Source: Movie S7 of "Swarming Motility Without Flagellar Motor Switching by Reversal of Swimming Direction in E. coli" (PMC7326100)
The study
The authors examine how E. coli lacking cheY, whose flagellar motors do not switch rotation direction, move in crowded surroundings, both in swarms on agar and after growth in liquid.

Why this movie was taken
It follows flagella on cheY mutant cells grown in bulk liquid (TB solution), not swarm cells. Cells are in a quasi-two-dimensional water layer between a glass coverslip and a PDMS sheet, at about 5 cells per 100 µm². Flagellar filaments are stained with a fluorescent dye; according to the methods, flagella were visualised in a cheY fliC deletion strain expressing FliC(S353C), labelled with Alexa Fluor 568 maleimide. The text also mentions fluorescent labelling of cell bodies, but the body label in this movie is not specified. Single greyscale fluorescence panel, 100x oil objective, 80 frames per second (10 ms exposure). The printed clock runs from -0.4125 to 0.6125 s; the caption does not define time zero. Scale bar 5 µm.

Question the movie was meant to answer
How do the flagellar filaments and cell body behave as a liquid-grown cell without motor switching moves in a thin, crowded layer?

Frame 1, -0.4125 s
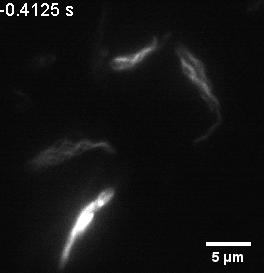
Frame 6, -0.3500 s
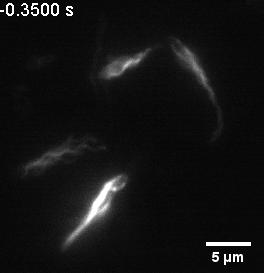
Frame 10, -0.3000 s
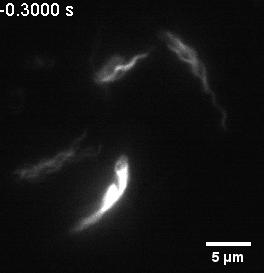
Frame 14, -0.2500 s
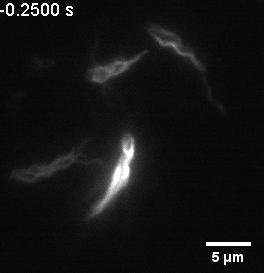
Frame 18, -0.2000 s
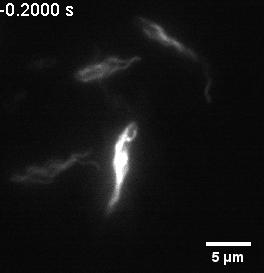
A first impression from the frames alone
A dim, weakly labelled cell may be the hidden obstacle: it crosses the brightest cell's path, is held through the stall, and leaves in the opposite direction. Seen: a faint near-vertical streak and haze lie beside the upper neighbour's head in frames 1-6. A smear appears just below that neighbour in frames 10-15 and extends toward the brightest cell by frame 17. In frames 19-36 a thin faint strand spans from the neighbour's flank to the brightest cell's leading pole, with little displacement, while the brightest cell stalls, bends and stops rolling. The strand fades as the arch forms (frames 38-40). From about frames 61-66 a faint strand with a broader far end emerges behind the departing brightest cell and moves away from it. Inference: these may be one dim swimmer that hits the bright cell's pole, jams with it, and slides past as the bright cell backs out. The stall would then be a two-cell encounter rather than surface pinning, and release could depend on both cells rearranging. Continuity through the glare between about frames 40 and 61 is not shown. The later strand could belong to the cell at the far edge.

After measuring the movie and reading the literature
A dim swimmer meets the reversing cell's front
In one movie of one bacterium that stops and backs out, a second, barely visible bacterium reaches its front end as it slows, and very probably the same dim cell slips out on the far side about half a second later, but whether it caused the stop is untested.

What cannot be tested comes first: there is no body or depth channel, so contact and cause are untested, and this is one encounter by one reversing cell in one movie.

The dim strand is real. In contrast-stretched frames it is a second swimmer with a broad front and a long tail. It comes down behind the upper neighbour at about 21.6 µm/s, closes on the bright cell's pole and meets it in projection at frames 18-22. The bright cell's best-fit slowing is at frame 17, from 39 to 22 to 11 µm/s, but earlier onsets fit nearly as well; its pole then turns to the right. At frames 57-60 a dim front appears on the far side, and its tail clears at frame 72 at 21.0 µm/s. This is not the far-edge cell.

The two strands are probably one cell. Heading, length and tail speed agree, and the tail arrives within about 0.14 s of a free-running schedule. The passage under the glare is not seen.

Was the dim cell held? If it is one cell, not for the whole half second: that would have cost about 10 µm. The early strand looked stationary partly because a tail slides along its own length. It went on in its own direction while the bright cell backed away. But the passage was not clean. The front is about 0.1 s late, then advances near 50 µm/s as the bright cell speeds up again, and at frame 40 a faint strand lies behind the expected tail. A brief mutual hindrance remains possible; so does a cell tilting or coming into focus.

Did the encounter cause the stop? Timing and turn direction favour it. Against it, in Movie S4 the one clear meeting with a dim cell gave slowing and deflection without reversal then; in S5 a cell stops with no visible partner; the pattern repeats in 0 of 3 other movies opened. Reversals at this density in swarm preparations are about 0.09 per second, far rarer than expected meetings, so coincidence is easy. Unlabelled bodies may be common here.

The source paper says in general that neighbours stop cells, but neither its text nor Figure 5C shows this partner; Figures 4, 6, S4 and S5 were also viewed. PMC5703839 and PMC11623706, opened in part, describe an unseen obstacle and a stop by liquid loss. What is left as new is small: a visible partner for one reversal. Phase contrast with flagellar imaging over many stalls would decide its role.

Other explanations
1) Surface, thinning layer or unlabelled body stops the bright cell and the dim swimmer passes at another depth: about 45%. For: S5, base rate, small net tail delay; about 45 cells expected in this 29 x 30 µm field at the stated density, fewer than ten seen. Against: timing, turn direction, the late front and its release as the bright cell restarts. Medians show nothing at the site in f1-13 or f73-83, but without a positive control for unlabelled bodies this counts for nothing.
2) Early and late strands are different cells: about 25%. The hidden interval allows it and the odd front motion would fit a cell coming into focus.
3) Late strand belongs to the far-edge cell: under 5%.
4) Late strand is a shed filament: under 5%; broad front, directed motion near 21 µm/s.
5) Left dim cell's tail touching the bright flank at about f11-19 contributed: about 10-15%, untested.
6) Gap strand after f38 is a filament of the upper neighbour: possible, unresolved.
Causes may overlap, so these do not sum to one.

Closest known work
Nearest: PMC7326100 (opened, the source): same movie and the general claim that neighbours stop cells, with reversal frequency rising with density. Left as new: one visible partner in this event and its timing. PMC5703839 (opened, passages): cells escape an obstacle 'not visible in images' in soft agar; same hidden-obstacle problem, but gel and motor switching. PMC11623706 (opened, passages): isolated B. subtilis swarmers stop through local liquid depletion, a stop without collision; different species and surface. PMC2897664 and PMC5960272, tried from memory or citation (flagella in swarms; cohesive swimming in liquid films), were not in the open collection, and the first id may be wrong since a check lists PMC2897679 for that work. Ten title-and-abstract searches were available and nine used; the encounter and crossing searches (19, 20, 24, 26, 31, 32) found no match, which is weak evidence.

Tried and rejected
My first reading, that the dim cell slid past almost unhindered, was narrowed after the late front, the near 50 µm/s advance and the f40 strand. A first ridge detector found nothing because its control window was contaminated. Automatic tail tips at f8-10 (false jump) and from f19 (neighbour's edge) were dropped; gap fronts and rears after f18 touched the region border and were not used. Brightness: early 33 and 21, gap 51, late 42-43; three of five comparison strands were missed (negative values), so brightness identifies nothing. Ridge contrast after f44 reads glare. Medians at the stall site lack a positive control.

